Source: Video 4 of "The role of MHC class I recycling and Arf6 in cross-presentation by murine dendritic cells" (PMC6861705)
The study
The authors examine how MHC class I molecules move through the endocytic pathway of mouse dendritic cells, and whether the small GTPase Arf6 matters for this traffic and for cross-presentation of different forms of the antigen ovalbumin.

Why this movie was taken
It is part of a live-imaging set comparing cells given immune complexes with cells given soluble antigen. It shows one individual cell taken from a wider field (Video 2). The cell is from the mouse dendritic line DC2.4, expressing Arf6 fused to mCherry (red). It was given complexes of an anti-ovalbumin antibody and DQ-OVA (green), a self-quenched ovalbumin that becomes brighter when degraded. Single panel, one confocal plane (spinning disk), 37°C, 5% CO2, one image every 30 s; the printed clock runs from 00:00 to 25:30 min:sec. Whether clock zero is the moment the complexes were added is not stated. No scale bar is given for this file.

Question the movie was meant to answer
Where are the Arf6 structures and the immune complexes over time, and do they come into contact inside or at the edge of the cell?

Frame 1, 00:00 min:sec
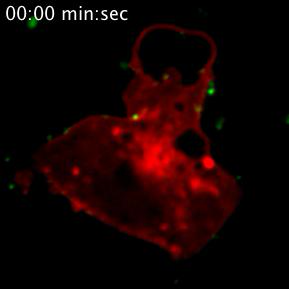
This dendritic cell samples its surroundings by endocytosis and macropinocytosis, and it can bind antibody-coated antigen through Fcγ receptors, which typically cluster and trigger uptake. Arf6, a small GTPase, cycles between GDP- and GTP-bound forms and, in other cells, supports actin-driven ruffling and the return of clathrin-independent cargo, including MHC class I, to the surface. Recycled MHC I could in principle supply molecules for cross-presentation, so the experiment asks whether Arf6 membranes meet incoming immune complexes. Arf6-mCherry reports where the protein is, not whether it is active; DQ-OVA brightens as proteolysis relieves its quenching, so poorly degraded complexes may be under-reported.

At clock zero the cell keeps Arf6 along its plasma membrane, in scattered peripheral puncta and in a dense central pool, probably a juxtanuclear recycling compartment beside the dim area that may be the nucleus. A thin Arf6-bearing rim encloses a large unlabelled space at one end, perhaps a forming macropinosome or a curved ruffle; a single plane cannot tell whether it is sealed. Most complexes are still outside or along the cell margin. One overlaps Arf6 signal at the base of the protrusion, and fainter ones overlap it nearby, but whether they are bound or internalised is unresolved.

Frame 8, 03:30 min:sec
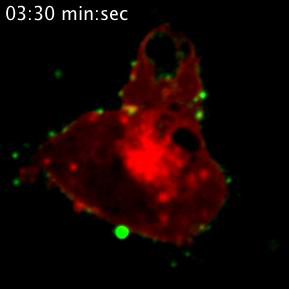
The dendritic cell is now gathering immune complexes on its surface, probably through Fcγ receptors. Complexes line much more of the margin, and a large aggregate that arrived by 00:30 has stayed at the edge for three minutes while others drifted past. Such rapid gains at the rim fit binding better than proteolytic unquenching of DQ-OVA. No distinct Arf6-rich cup surrounds the aggregate, so attachment alone has not visibly concentrated Arf6 there.

At the base of the protrusion, the early contact has persisted and broadened into a patch shared by complexes and Arf6, perhaps an uptake site or a membrane fold. The Arf6-bounded space has narrowed, and complexes have appeared along its inner face since about 02:00, favouring a ruffle open to medium over a sealed macropinosome.

Inside, the central Arf6 pool has grown denser while a bright peripheral structure beside the vacuole faded. Inward membrane traffic could explain this, as could movement through the focal plane. No clear complex has reached that pool.

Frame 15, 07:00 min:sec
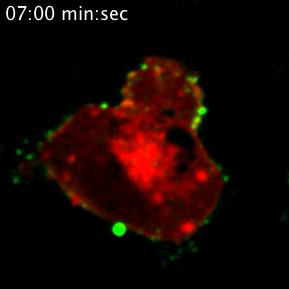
The dendritic cell is pulling in its protrusion, and the space bounded by Arf6 membrane has closed. The space, already about 60% smaller at 03:30 than at the start, pauses until 04:30, halves by 05:00 and is almost gone by 06:30, while the tip retracts faster after 05:00. It shrank in place and left no vacuole moving inward, so a collapsing ruffle or fold fits better than a sealed macropinosome, although closure above or below this plane is possible.

As the protrusion rounds up, complexes and Arf6 increasingly overlap along its margin. Actomyosin contraction probably gathers and folds the membrane there, which would concentrate both signals without new Arf6 recruitment. At the older contact, complex signal has fallen relative to Arf6, through departure or focal drift. A small complex appeared inside the protrusion outline at 04:30–05:00, a candidate for uptake, but it cannot be followed confidently afterwards.

The large aggregate remains attached and unengulfed. The central Arf6 pool keeps the size it reached by 03:30, so that gain was not a passing fluctuation, and no distinct complex has clearly entered it.

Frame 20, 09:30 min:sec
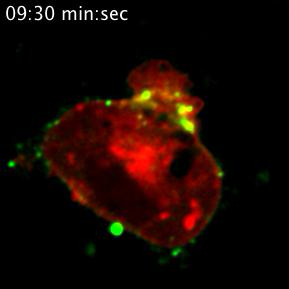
The dendritic cell finishes contracting its old protrusion, then abruptly pushes out new membrane past the captured complexes. Until 09:00 the protrusion narrows, faster after 08:00, while complexes along its flank gather into a few bright clusters overlapping Arf6; the double-positive area grows about sevenfold from 07:30 to 09:30. Membrane folding and receptor clustering probably compact them; added complexes or DQ-OVA unquenching could also brighten them. By 09:30 a thin, almost complex-free lobe, a ruffle or perhaps a bleb, extends beyond this band. The complexes therefore lie within the cell outline largely because the edge advanced past them, so engulfment is possible but they could still sit in an open fold.

The central Arf6 pool begins to disperse, its bright area falling by about a third after 08:00 while total Arf6 signal in the cell does not drop. Redistribution could explain this, perhaps pushed by vacuolar space shifting inward beside it, but so could tilting out of plane. Small double-positive puncta deeper in the cytoplasm are better uptake candidates, although none is clearly in that pool. Two bright Arf6 structures at the far end converge, but fusion is unresolved. The large aggregate stays unengulfed.

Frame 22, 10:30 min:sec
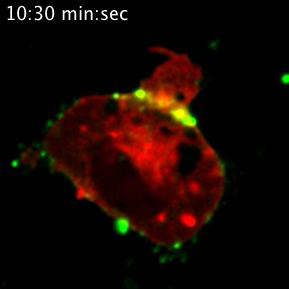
The dendritic cell is remodelling its new lobe as an active ruffle. Its smooth edge becomes spiky by 10:00, then narrows and sends out a thin curved extension by 10:30, which favours actin-driven protrusion over the bleb I allowed earlier. The complexes stay at the lobe's neck instead of moving outward with the new membrane. Two clusters merge into one elongated patch, with stronger Arf6 overlap on its inner side, and another sits at the opposite notch. Because these clusters now reach the exposed margin, the case for engulfment weakens; they are probably still largely in surface folds, perhaps tethered to cortical actin.

The central Arf6 pool disperses quickly, its bright area falling by more than half within this minute while Arf6 across the cell stays steady, so spreading is likelier than loss. Vacuoles beneath the band change size, and one appears in the lobe near its neck, perhaps a macropinosome or a fold in section. None visibly contains complexes. The deeper double-positive puncta fade or leave the plane without visible delivery to the pool.

At the far end, the converging Arf6 structures have separated, arguing against stable fusion. The large aggregate dims slightly as its inner side begins to overlap the margin, but most of it remains outside.

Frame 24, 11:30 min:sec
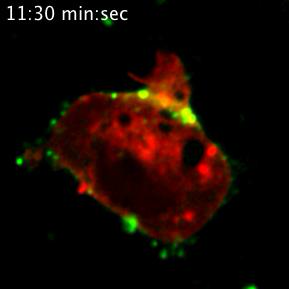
The dendritic cell is partly withdrawing its ruffle while keeping its captured complexes at the neck. The lobe breaks into several spikes by 11:00, then narrows by 11:30, and its thin extension swings back toward the cell body, as expected when actin protrusions turn over within a minute. The small vacuole in the neck persists, so a macropinosome is now somewhat likelier than a passing fold, but it carries no visible complexes.

At the opposite notch, the elongated patch compacts by 11:00, and by 11:30 an Arf6-poor tongue of complexes reaches inward beside the vacuoles. This could be early uptake or a deeper surface fold; separation from the margin would be needed to tell.

The large vacuole shrinks slightly, perhaps by losing fluid or membrane, while two bright Arf6 structures come to lie beside it, one at the cell margin. Fusion is not visible, and neither carries detectable complexes. The central Arf6 pool disperses further.

The large aggregate sinks into the cell edge: by 11:30 the Arf6 margin runs across its middle and its outer part has dimmed. This could be the start of engulfment, but the edge sliding over it or focal drift would look the same.

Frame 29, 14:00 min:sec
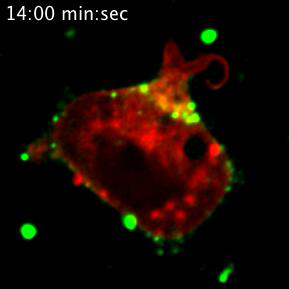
The dendritic cell is probably beginning to internalise complexes at the ruffle's neck. The inward tongue resolves into a separate round punctum by 12:30 and holds its place beside a vacuole through 14:00. This meets the separation test I set and strengthens the case for uptake, though a deep fold cut by this plane could look similar. Its Arf6 overlap rises together with Arf6 in the surrounding neck, so recruitment to the punctum itself is not shown. Its neighbours separate into distinct puncta but stay at the margin. Brightness cannot settle it, because free aggregates shine strongly without entering the cell.

The ruffle retracts to a stub by 12:30 while Arf6-bearing sheets appear beyond it. They visibly rejoin the lobe by 14:00 as a spike and a curled extension, so they were probably folds arching out of plane.

At the far end, a bright Arf6 structure enlarges, then gives way to several scattered puncta after 13:00, through fission or arrival from other planes. None visibly carries complexes.

The large aggregate lies mostly within the outline at 12:00–12:30, then is back at the outer side of the margin with its brightness restored by 14:00. This reversal argues against completed engulfment and fits rocking against the edge or focal drift.

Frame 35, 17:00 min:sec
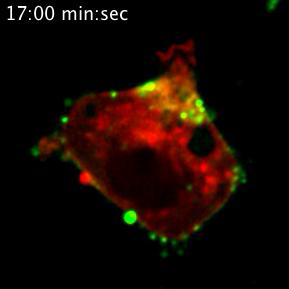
The dendritic cell now shows its clearest candidate for internalised antigen. A small complex emerges faintly at 16:00 deep in the cytoplasm, well inside the margin near the probable nucleus, and persists through 17:00 with a slight shift. It could be a vesicle entering the plane or DQ-OVA becoming unquenched, although a complex on the surface above or below is not excluded. Its Arf6 overlap is weak, and it stays separate from the bright Arf6 puncta.

Those puncta shift from the far end toward the flank beneath the vacuole, probably by vesicle transport. One structure there overlaps faint complex signal at 14:30–15:30, and another at the margin beside the vacuole abuts a surface complex; the others carry none that is visible.

At the ruffle's neck, the separated punctum persists without advancing inward, so any uptake there has not led to visible transport toward the central pool. Around it both signals build up in the lobe, where the double-positive area grows by about 40% as the opposite cluster broadens; folding, new arrivals or unquenching could each contribute. The ruffle keeps remodelling every 30 seconds. The large vacuole enlarges by more than a third and tapers toward the neck by 17:00, perhaps through fusion or cytoskeletal pulling. The large aggregate remains unengulfed.

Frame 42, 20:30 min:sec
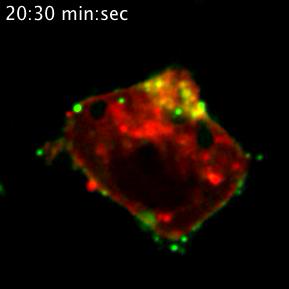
The dendritic cell is probably internalising complexes at several sites, and some now meet Arf6 membranes deep inside. On the side of the lobe away from the large vacuole, a complex held near the margin through 20:00 lies clearly beneath it by 20:30, with little Arf6 overlap. At the neck, the separated punctum loses much of its Arf6 overlap after 18:00 and now borders a small vacuole that appears by 20:00 as the large vacuole shrinks by about 40%, perhaps through fluid transfer or fission.

The deep complex peaks at 17:30, fades from 18:00 and is lost by 20:00. From 19:00, and most clearly at 20:00, complex signal overlaps a large Arf6 structure below the vacuole, more strongly than the faint overlap near there at 15:00. Fusion or close apposition could explain it.

A bright Arf6 punctum appears beside the large aggregate at 20:00. The aggregate then loses more than half its signal between frames and lies almost wholly within the outline at 20:30, suggesting possible engulfment, although movement out of plane fits such a fast loss equally well. The ruffle retracts into a blunt lobe crowded with double-positive clusters; folding may still account for these.

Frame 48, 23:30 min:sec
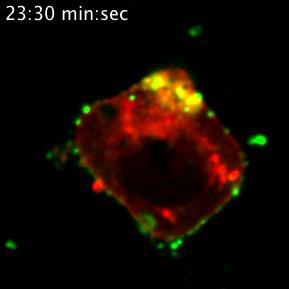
The dendritic cell enlarges its main vacuole until 22:30, then loses it between frames. It swells against the margin, probably by fluid intake or fusion with the small neck vacuole that shrinks meanwhile; by 23:00 Arf6-bearing cytoplasm fills its place. Such sudden loss fits discharge to the medium, collapse or movement out of plane, but no opening is visible. Its lumen holds no distinct complex, but its faint, diffuse DQ-OVA-channel signal, climbing since about 08:00, is now highest, while the probable nucleus and the nearby medium stay almost dark. General haze is therefore unlikely; soluble antigen or its fragments probably collect there.

Below the vacuole, Arf6 structures gather beside the adjacent margin, and one overlaps weak complex signal at 22:00–23:30, so contact with antigen there recurs.

In the blunt lobe, double-positive clusters coalesce into fewer, brighter patches, probably through compaction. The neck punctum ends beneath them rather than moving deeper, while the complex on the lobe's other side stays just inside the margin, supporting its uptake.

The large aggregate brightens, nearly vanishes, then returns by 23:30 as a faint ring inside the outline. This reversal points to focal movement behind its earlier dimming; engulfment remains possible but unproven.

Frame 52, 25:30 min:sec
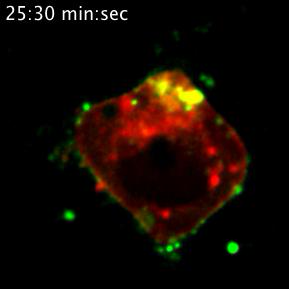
The dendritic cell holds its shape while reshuffling Arf6 membranes, probably by vesicle transport along the cytoskeleton. Along the flank where the main vacuole was lost, the tight Arf6 cluster loosens into separate puncta by 24:30. One then brightens nearer the nucleus while its outer neighbour, which overlaps weak complex signal until 24:30, dims without visibly handing antigen on. At the far end, an elongated Arf6 structure resolves into two puncta by 24:30, then only one remains, so fission and departure from the plane are both possible.

The complex that slipped beneath the margin at 20:30, on the other side of the lobe, now meets a dense Arf6 patch that forms against it by 25:00. Having stayed inside for five minutes before this contact, it is the strongest case here of Arf6 membrane meeting internalised antigen, although fusion is unresolved.

In the blunt lobe, double-positive clusters pack into one brighter patch. The large aggregate's ring fades to a diffuse patch within the outline, still compatible with engulfment or focal drift. The movie ends with contacts concentrated at the lobe and no clear antigen delivery to the central Arf6 pool.

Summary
The dendritic cell captures immune complexes, probably through Fcγ receptors, while remodelling its surface and Arf6-bearing membranes. At 00:00 most complexes are outside or at the margin, and Arf6 marks the plasma membrane, scattered puncta and a dense pool beside the probable nucleus. By 03:30 complexes line much more of the margin. The cell withdraws its large protrusion by 09:00, gathering complexes into clusters that overlap Arf6. It then extends a ruffle from 09:30, which retracts to a stub by 12:30 and keeps remodelling. Meanwhile the dense central pool disperses (08:30–11:30) without loss of Arf6 signal from the cell as a whole to match, and does not regain its density.

Probable uptake begins at the neck at 11:30–12:30, where a complex separates from the margin, and continues on the other side of the lobe at 20:30. Between 20:30 and 25:30 the clusters in the blunt lobe compact into bright patches rich in both signals. Vacuoles swell and disappear without distinct complexes inside. Clear delivery of complexes to the central pool is never seen, and DQ-OVA brightness cannot separate degradation from added or compacted complexes.

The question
The movie answers this partly. It shows where both signals lie and that they repeatedly overlap. At the edge, overlap begins at the protrusion's base (00:00), strengthens at the ruffle's neck (09:30, 11:30) and is greatest in the lobe (20:30, 25:30). Inside, candidate contacts are fewer: weak, intermittent overlap with structures below the vacuole (14:30–15:30, 19:00–24:30), and an Arf6 patch at 25:00–25:30 against a complex that had lain beneath the margin since 20:30. Many bright Arf6 puncta carry no visible complexes. In the paper's single-cell movie of soluble DQ-OVA, whose clock starts at 20:00, the antigen signal instead fills the central Arf6 pool; one cell of each kind is only suggestive. One confocal plane cannot distinguish membrane fusion from apposition, or endosomes from surface folds, and it says nothing about Arf6 activity or cross-presentation.

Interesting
First, complexes concentrate at one pole (09:30–25:30), on the side of the probable nucleus where the central Arf6 pool already lay at 00:00. Receptor capping toward a pre-existing cell polarity could explain this. I am confident of the accumulation, less so of the link. Labelled Fcγ receptors, F-actin and centrosomes in three dimensions, with actomyosin inhibitors, would test it.

Second, the large vacuole holds no distinct complex, although complexes sit beside it, yet it slowly gains diffuse DQ-OVA-channel signal from about 08:00 to 22:00. Soluble antigen or fragments may reach this fluid compartment while receptor-bound aggregates are kept out. The vacuole is present, without that signal, at 00:00. Confidence is moderate; fluorescent dextran given together with the complexes, plus a macropinocytosis inhibitor, would test it.

Third, the large aggregate stays attached for many minutes without a distinct Arf6-rich cup, sinks into the edge and returns (11:30–14:00), then appears as a dim ring or patch within the outline (23:30–25:30). Uptake may be stalled or slow, with little Arf6 enrichment. Confidence is low because of focal drift. Volumetric imaging with external-fluorescence quenching, in control and Arf6-depleted cells, would decide.

